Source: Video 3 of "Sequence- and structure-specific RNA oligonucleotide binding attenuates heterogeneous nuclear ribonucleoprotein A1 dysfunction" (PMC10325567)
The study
The authors use blue light to control self-association of the RNA-binding protein hnRNPA1 (A1) in cultured human HEK293T cells, and test what added RNAs do to it.

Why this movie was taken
It is the condition with added non-sequence-specific RNA, to be compared with untreated and transfection-reagent-only cells. Live cells express OptoA1: A1 fused to the light-responsive protein Cry2PHR and to mCherry. They were transfected with total RNA extracted from HEK293T cells (0.25, 0.5 or 1.0 µg were used; the dose here is not stated) and then kept under 465 nm blue light, switched off briefly for each image. Grey levels show mCherry, that is, OptoA1; nothing else is labelled. Single panel, inverted fluorescence microscope, 40x oil objective. Printed clock 0 to 240 min; 25 frames, so probably about 10 min apart (images were acquired every 5 min). Scale bar 10 µm.

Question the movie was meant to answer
With total RNA added, does the distribution of OptoA1 in the cells change during blue light, and if so when, where and how?

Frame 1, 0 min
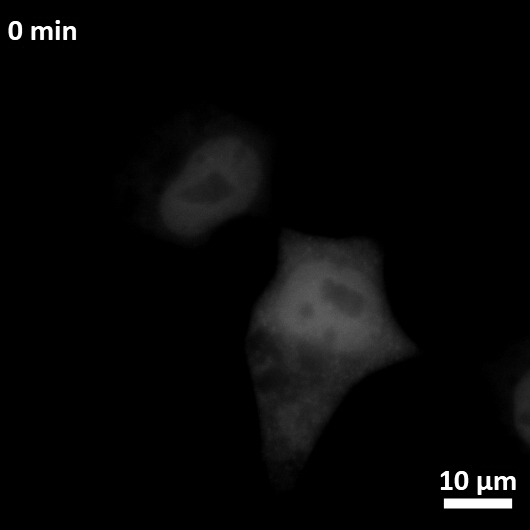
HnRNPA1 is a nuclear RNA-binding protein that packages pre-mRNA and helps control splicing. It binds RNA through two RRM domains and RGG motifs, and its C-terminal prion-like domain makes weak contacts with other copies. Transportin returns it to the nucleus as it shuttles through the cytoplasm. In OptoA1, blue light excites Cry2PHR, which oligomerises and raises the local A1 concentration, so prion-like domains can condense and perhaps harden into lasting clusters. RNA can push either way: in other systems, a little RNA bridges such proteins into condensates, while plentiful RNA occupies them and keeps them soluble. The experiment asks which way bulk, non-sequence-specific RNA pushes.

For now OptoA1 is essentially soluble. It fills the nucleoplasm of both fully visible cells evenly and is depleted from sharply outlined areas that are almost certainly nucleoli, as expected for A1. The brighter cell, presumably expressing more, also holds a clear cytoplasmic pool, whereas its dimmer neighbour keeps nearly all its signal in the nucleus. Organelles probably exclude the protein from the dark patches beside the brighter nucleus. That cell's cytoplasm is faintly grainy, but no distinct clusters stand out. The two cells thus offer different starting concentrations, which could affect when each responds.

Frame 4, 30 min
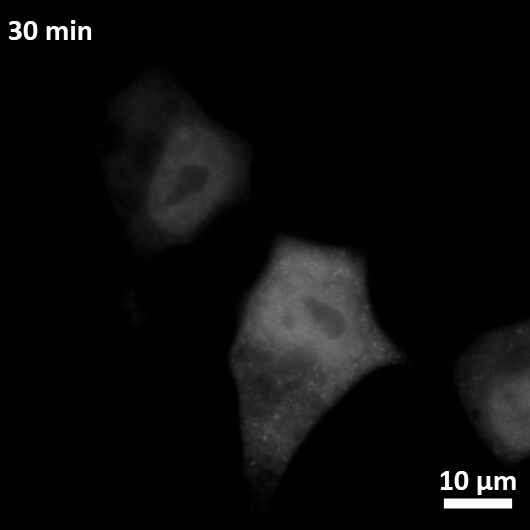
OptoA1 is starting to cluster in the cytoplasm while staying soluble in the nucleus. In the brighter cell, the faint cytoplasmic grain sharpens gradually after 10 min into many small puncta by 30 min, near the cell edges and in the tapered extension. The partly visible neighbour also shows a few. The nucleoplasm forms no comparable foci and nucleoli still exclude A1, although nuclear concentration was initially higher, so concentration alone cannot explain where clusters form. Earlier work found that full-length OptoA1 clusters only in the cytoplasm, whereas its prion-like domain without the RRMs also forms nuclear clusters, reaching half-maximum at 5 rather than 55 min (PMC7998649). RNA binding therefore probably restrains A1, most of all among abundant nuclear RNA. The slow pace is not A1's alone, since the Cry2-mCherry tag by itself took 64 min; mCherry in endosomes or lysosomes could also look similar.

Both cells also gain OptoA1, about 1.5-fold in the brighter and 1.8-fold in the dim one, and the cytoplasm gains faster than the nucleus. The nucleus brightens too, so no net export is needed; new protein or mCherry maturation probably feeds the rise, and poor re-entry of oligomers may add to it. Puncta begin at about the same time in reagent-only and untreated cells, so added RNA has not clearly delayed the onset.

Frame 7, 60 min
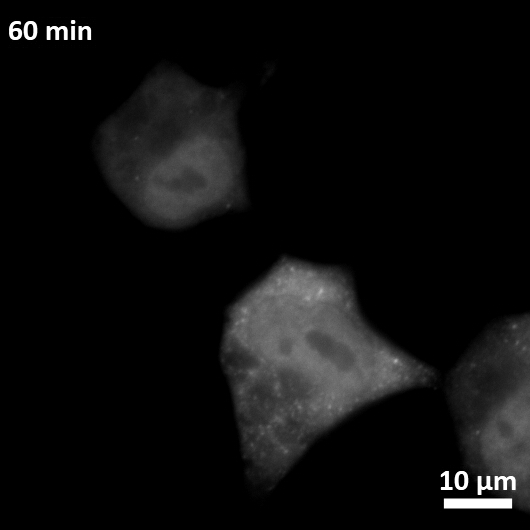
OptoA1 clustering is advancing in the brighter cell's cytoplasm but barely beginning in the dim one. In the brighter cell, puncta gradually become more numerous and brighter, especially in the cytoplasm capping the nucleus and in the extension, while others line the strands between organelle-rich dark areas. The partly visible neighbour also gains brighter puncta. The dim cell shows only a few isolated ones by about 50 to 60 min, some 20 to 30 min behind the brighter cell. That lag fits concentration-dependent nucleation, though three cells cannot prove it.

Clusters remain small and hold only about 3% of the mCherry signal, so growth is slow, with little fusion; whether they are liquid or solid cannot be judged. Untreated and reagent-only cells at 60 min already carry bright compact bodies, holding about 9% and 16% of the signal. Added RNA is not stopping cytoplasmic clustering, but may be slowing growth; one field per condition cannot establish that.

The nucleoplasm stays smooth and the nucleoli stay clear. Cytoplasm capping the brighter nucleus now outshines it. Since time zero OptoA1 has doubled in the brighter cell and risen 2.8-fold in the dim one, and both nuclei are brighter too, so accumulation of new or newly fluorescent protein explains much of this; retention of oligomers outside may contribute.

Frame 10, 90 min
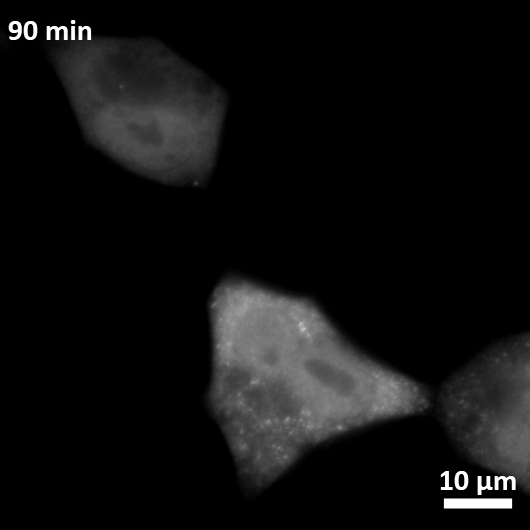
OptoA1 clustering in the brighter cell is now more rearrangement than rapid growth. Its puncta are somewhat coarser in the organelle-rich cytoplasm, where they border the dark areas, and by 80 to 90 min several sit in a tight group beside the nucleus. They remain separate spots, so they are probably being gathered by crowding or transport along the cytoskeleton rather than fusing like liquid drops; endosomes or lysosomes carrying mCherry could gather similarly. Puncta in the cap over the nucleus become less distinct within a bright diffuse pool, though focus and cell reshaping could cause this. The cell's tapered extension reaches the partly visible neighbour from about 70 min.

The neighbour gains puncta, but the dim cell still shows only one or two distinct ones while it moves and changes shape, perhaps because its OptoA1 concentration is near the clustering threshold. Its nuclear and cytoplasmic levels have drawn closer, yet its nucleus is nearly twice as bright as at the start. The cytoplasm is therefore filling faster, rather than the nucleus emptying, which fits continued synthesis with or without poor nuclear re-entry. Nucleoplasm in both cells remains free of foci.

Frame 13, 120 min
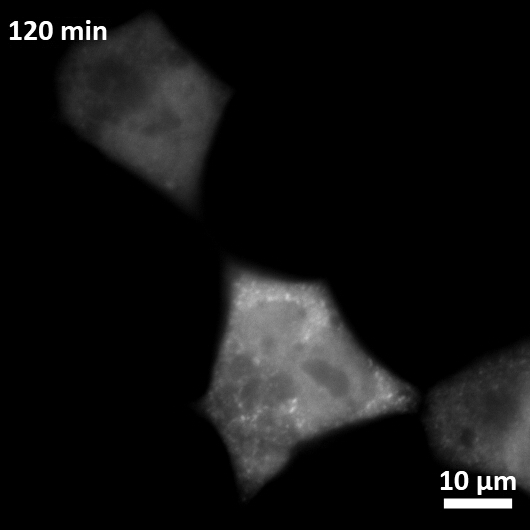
OptoA1 keeps clustering in the brighter cell's cytoplasm, but the clusters shuffle between groups rather than grow into large bodies. The tight group beside the nucleus persists to 100 min, then loosens by 110 min, while another becomes prominent where the nucleus meets the organelle-rich cytoplasm. A loose gathering of separate clusters, perhaps moved by cytoskeletal transport or cell reshaping, explains this better than fusion. Puncta reappear in the cap and line the nuclear edge by 120 min, so their earlier fading was probably a focus or shape effect rather than dissolution.

The brightest part of the cap stays about 1.2 to 1.3 times as bright as the smooth nucleoplasm, little changed since 60 min, while both brighten. OptoA1 is thus still accumulating on both sides of the nuclear envelope; thickness and out-of-focus light affect the ratio.

The dim cell's sparse puncta do not persist, leaving at most a blurred spot near its tip, and the partly visible neighbour's puncta look fainter; focus could hide some in both. The dim cell extends toward the brighter one and they appear to touch from about 110 min, so both remain motile despite the clustering.

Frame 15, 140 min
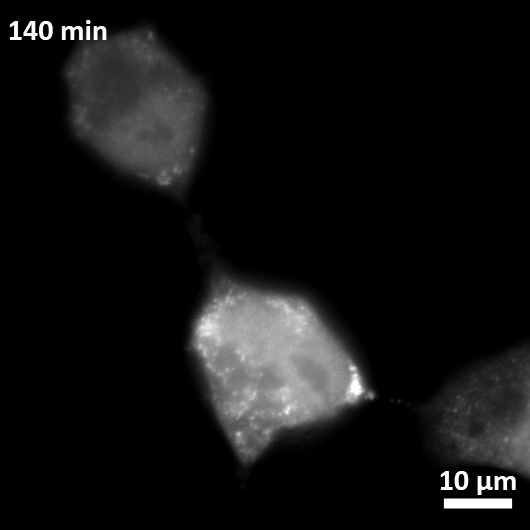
The brighter cell is pulling in its tapered extension and packing the OptoA1 clusters there into one dense mass. The clusters crowd together by 130 min, then the tip retracts several micrometres by 140 min, leaving a thin, beaded thread toward the neighbour, probably a retraction fibre. Such an abrupt rise where the cytoplasm is shrinking points to existing clusters being compacted, not to a burst of new assembly; thickening would also brighten them. Small knobs along the mass suggest aggregated particles rather than one smooth droplet, though its core is too bright to resolve.

The dim cell also rounds and now shows distinct puncta around its periphery and at its tip, where faint ones were visible at 130 min. It may finally be clustering, but puncta sharpen in all three cells while nucleoli blur, so a focus shift could be revealing clusters I thought had not persisted. Both nuclei stay free of foci. Whether the contraction reflects stress or ordinary motility is unclear.

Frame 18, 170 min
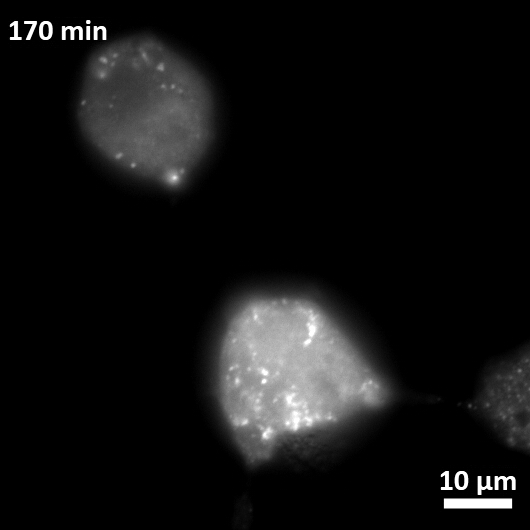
OptoA1 clusters are coarsening as all three cells round up or pull in. In the brighter cell, the fine cytoplasmic grain gives way from 150 to 170 min to fewer, larger and brighter bodies, mainly beside the nucleus and along the lower margin. Contraction probably brings small clusters together, and they may also recruit soluble A1. The irregular clumps and the chain beside the nucleus do not relax into spheres, so they behave more like sticking particles than fast-fusing droplets, although a substantial diffuse pool remains.

The dim cell loses its link to the brighter one by 150 min and rounds. Its puncta persist and enlarge, including a bright one at its former tip, so it has now clustered, which focus alone would not explain.

The dense mass in the brighter cell's tip stays compact at 150 min, then becomes a blurred swelling with a few puncta; defocus or dispersal could explain this, so dissolution is unproven. The nucleoplasm shows no clear foci. Rounding of neighbouring cells suggests shared stress of untested cause. In earlier work, 120 min of blue light alone did not activate eIF2α stress signalling in untransfected HEK293T cells, whereas OptoA1 clusters overlapped stress granules (PMC7998649), so aggregation or transfection are likelier candidates than light alone.

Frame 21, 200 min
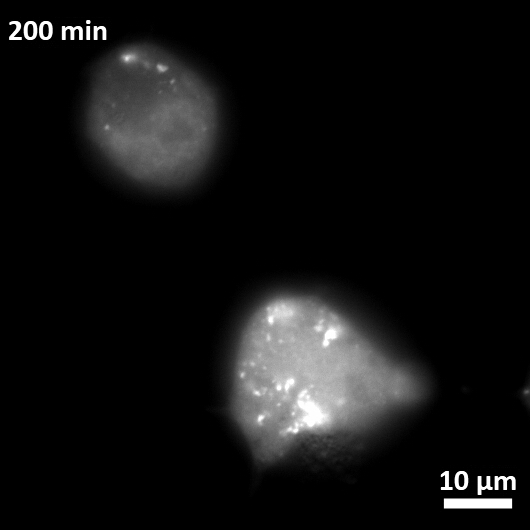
The brighter cell is gathering many of its OptoA1 clusters into a few large bodies. Between 170 and 180 min, the scattered clumps along its lower margin pack into one irregular mass about 6 µm long, apparently beside the nucleus, which persists at 200 min. The faint puncta thin out, although discrete bright ones remain in the cytoplasm on one side. The chain on the opposite side of the nucleus shortens into a compact clump. A third bright mass, 3 µm or more long, appears at the cell's upper edge at 190 min, but only a haze and small puncta remain there at 200 min, so it moved out of focus or dispersed. Lobed outlines still suggest particles that stick together rather than drops that fuse fully, though the saturated core hides any internal structure. Dynein-driven transport, as in aggresome formation, could concentrate them, but contraction could too.

The dim cell follows on a smaller scale: puncta at its upper edge merge or crowd into two larger clumps. Its tip cluster disappears after 180 min as that side blurs, so loss is unproven. Likewise, the brighter cell's tip mass sharpens at 180 min and blurs again, which favours defocus over dissolution.

The smooth nucleoplasm still shows no clear foci. Added RNA has not prevented this late coarsening.

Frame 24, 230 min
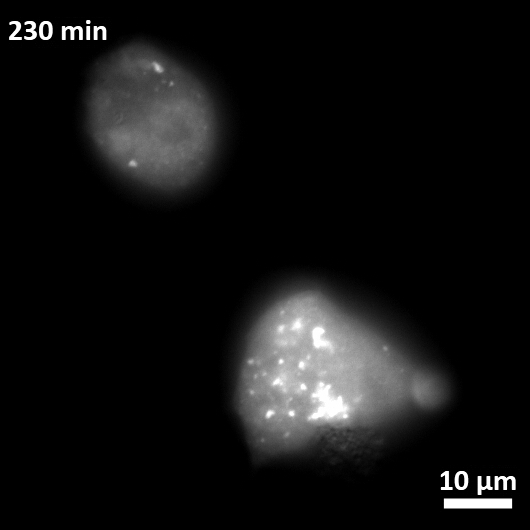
OptoA1's large bodies persist in the brighter cell, and gathering has slowed. The main mass stays about 6 µm long, covers some 14 to 17 µm², and keeps an irregular, lobed outline for the full 30 min. The smaller clump packs together by 210 min and enlarges, then shifts inward and bends into a hook rather than rounding. This supports sticking, slowly rearranging aggregates over fast-fusing droplets, although saturation hides their interiors. Discrete puncta still fill the cytoplasm on one side, so not all clusters are collected into the large bodies.

The former tip becomes a smooth, round swelling behind a neck by 210 min and lasts to 230 min. It is probably a bleb or a remnant of the retracted extension, holding mostly soluble OptoA1. Its dense mass has not reappeared, so dispersal or relocation now competes with defocus.

The dim cell keeps only a few clusters, swapping in and out of view at its edge, perhaps as it rolls. Its nucleus shows no clear foci; the brighter cell's nuclear boundary is now too indistinct to be certain.

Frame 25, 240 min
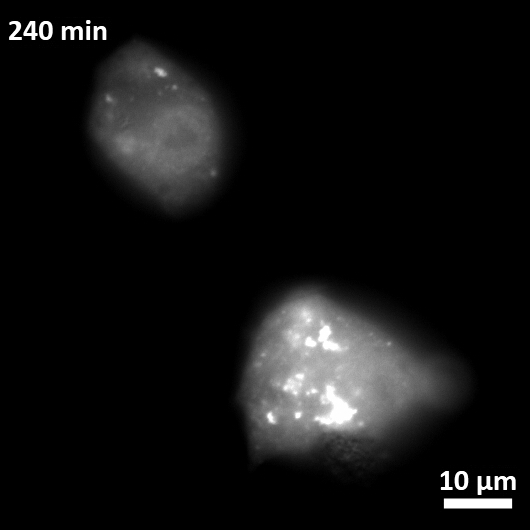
OptoA1 ends four hours of blue light in lasting cytoplasmic aggregates that are still rearranging. In the brighter cell the main mass persists, still lobed. The hook straightens into an angular clump with a separate body beside it, and several scattered puncta give way to a grainy patch of closely packed ones. Touching clusters keep their outlines over 10 min, which again favours sticking over fluid fusion, though turnover of molecules inside them is untested.

The swelling at the former tip loses its neck and broadens into a blurred protrusion continuous with the cell body. A bleb being reabsorbed fits better than a pinched-off remnant, but defocus contributes.

The dim cell elongates and keeps only a few peripheral clusters. Its nucleus has a clear nucleolus and no foci. Cytoplasm pressed beside it is about as bright, but the rest of the cytoplasm reaches only about 60% of the nuclear level, so nuclear enrichment is reduced, not gone. The nucleus is more than twice as bright as at 0 min, so it has not emptied.

Added total RNA therefore did not prevent cytoplasmic clustering. Untreated and reagent-only cells also end with large cytoplasmic bodies and diffuse nuclei, but had compact bright bodies by 60 to 90 min; RNA may thus delay growth, which single fields cannot prove.

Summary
OptoA1 couples light-driven Cry2 oligomerisation to hnRNPA1's self-associating prion-like domain, so blue light can raise local A1 concentration enough to seed clusters. At 0 min OptoA1 was diffuse, nuclear-enriched and excluded from nucleoli, with a clear cytoplasmic pool only in the brighter cell. That cell formed small cytoplasmic puncta between 10 and 30 min, and they grew more numerous by 60 min. The dimmer cell showed only sparse, unstable puncta until about 130 to 140 min, which fits concentration-dependent nucleation. Total OptoA1 signal meanwhile rose about 3-fold in the brighter cell and 4.6-fold in the dimmer one. Nuclei brightened too, but the cytoplasm gained faster. From about 140 min the cells pulled in or rounded, and from 150 to 200 min many of the brighter cell's clusters packed into a few large, irregular bodies that lasted to 240 min. The dimmer cell kept only a few. Clusters that touched kept lobed outlines, so they probably stick together rather than fuse as fluid drops.

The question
Yes: with total RNA added, OptoA1 changes from diffuse to clustered, in the cytoplasm. Puncta appear by 30 min in the brighter cell, are plain at 60 min, and coarsen from 150 min, with a main body about 6 µm long from 180 min. The dimmer cell clusters later and less. No clear nuclear foci form, although late blur makes the brighter nucleus uncertain. How is only partly answered, since growth, crowding, transport and contraction are not separated.

The untreated and reagent-only movies show the same cytoplasmic location and a similar onset (about 20 to 40 min), but bright compact bodies by 60 to 90 min. At 60 min clusters hold about 3% of the signal here, 9% in untreated and 16% in reagent-only cells. RNA may therefore slow growth without blocking onset. This rests on one field each, with unequal expression, unknown dose and no proof of RNA uptake.

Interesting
First, the nucleoplasm stays smooth although it began with more OptoA1 than the cytoplasm, as in both controls. Earlier work found that the A1 prion-like domain without its RRMs clusters in nuclei within minutes (PMC7998649), so RNA binding probably keeps A1 soluble there. The pattern is sure, the cause likely; point mutations that block RNA binding in full-length OptoA1, or blocking transcription, would test it.

Second, the dimmer cell's nuclear enrichment shrinks but survives at 240 min, while its nucleus becomes more than twice as bright. Continued synthesis or mCherry maturation is therefore a main suspect, with poor re-entry of oligomers through transportin a possible addition. Signal also rises in the controls, so the rise does not need added RNA. Cycloheximide, a light-blind Cry2 mutant and confocal nuclear-to-cytoplasmic ratios would separate these.

Third, large bodies form as the cells round. Contraction or dynein transport could gather clusters as in aggresomes, or aggregation could stress the cells; the timing is only a correlation. A reagent-only cell also rounds late, whereas most control clusters enlarge in spread cells, so neither rounding nor coarsening requires RNA, and coarsening does not require rounding. OptoA1 clusters overlapped stress granules in earlier work (PMC7998649). Nocodazole or dynein inhibition, FRAP, stress-granule and lysosome markers, and illuminated cells expressing Cry2-mCherry alone would help.

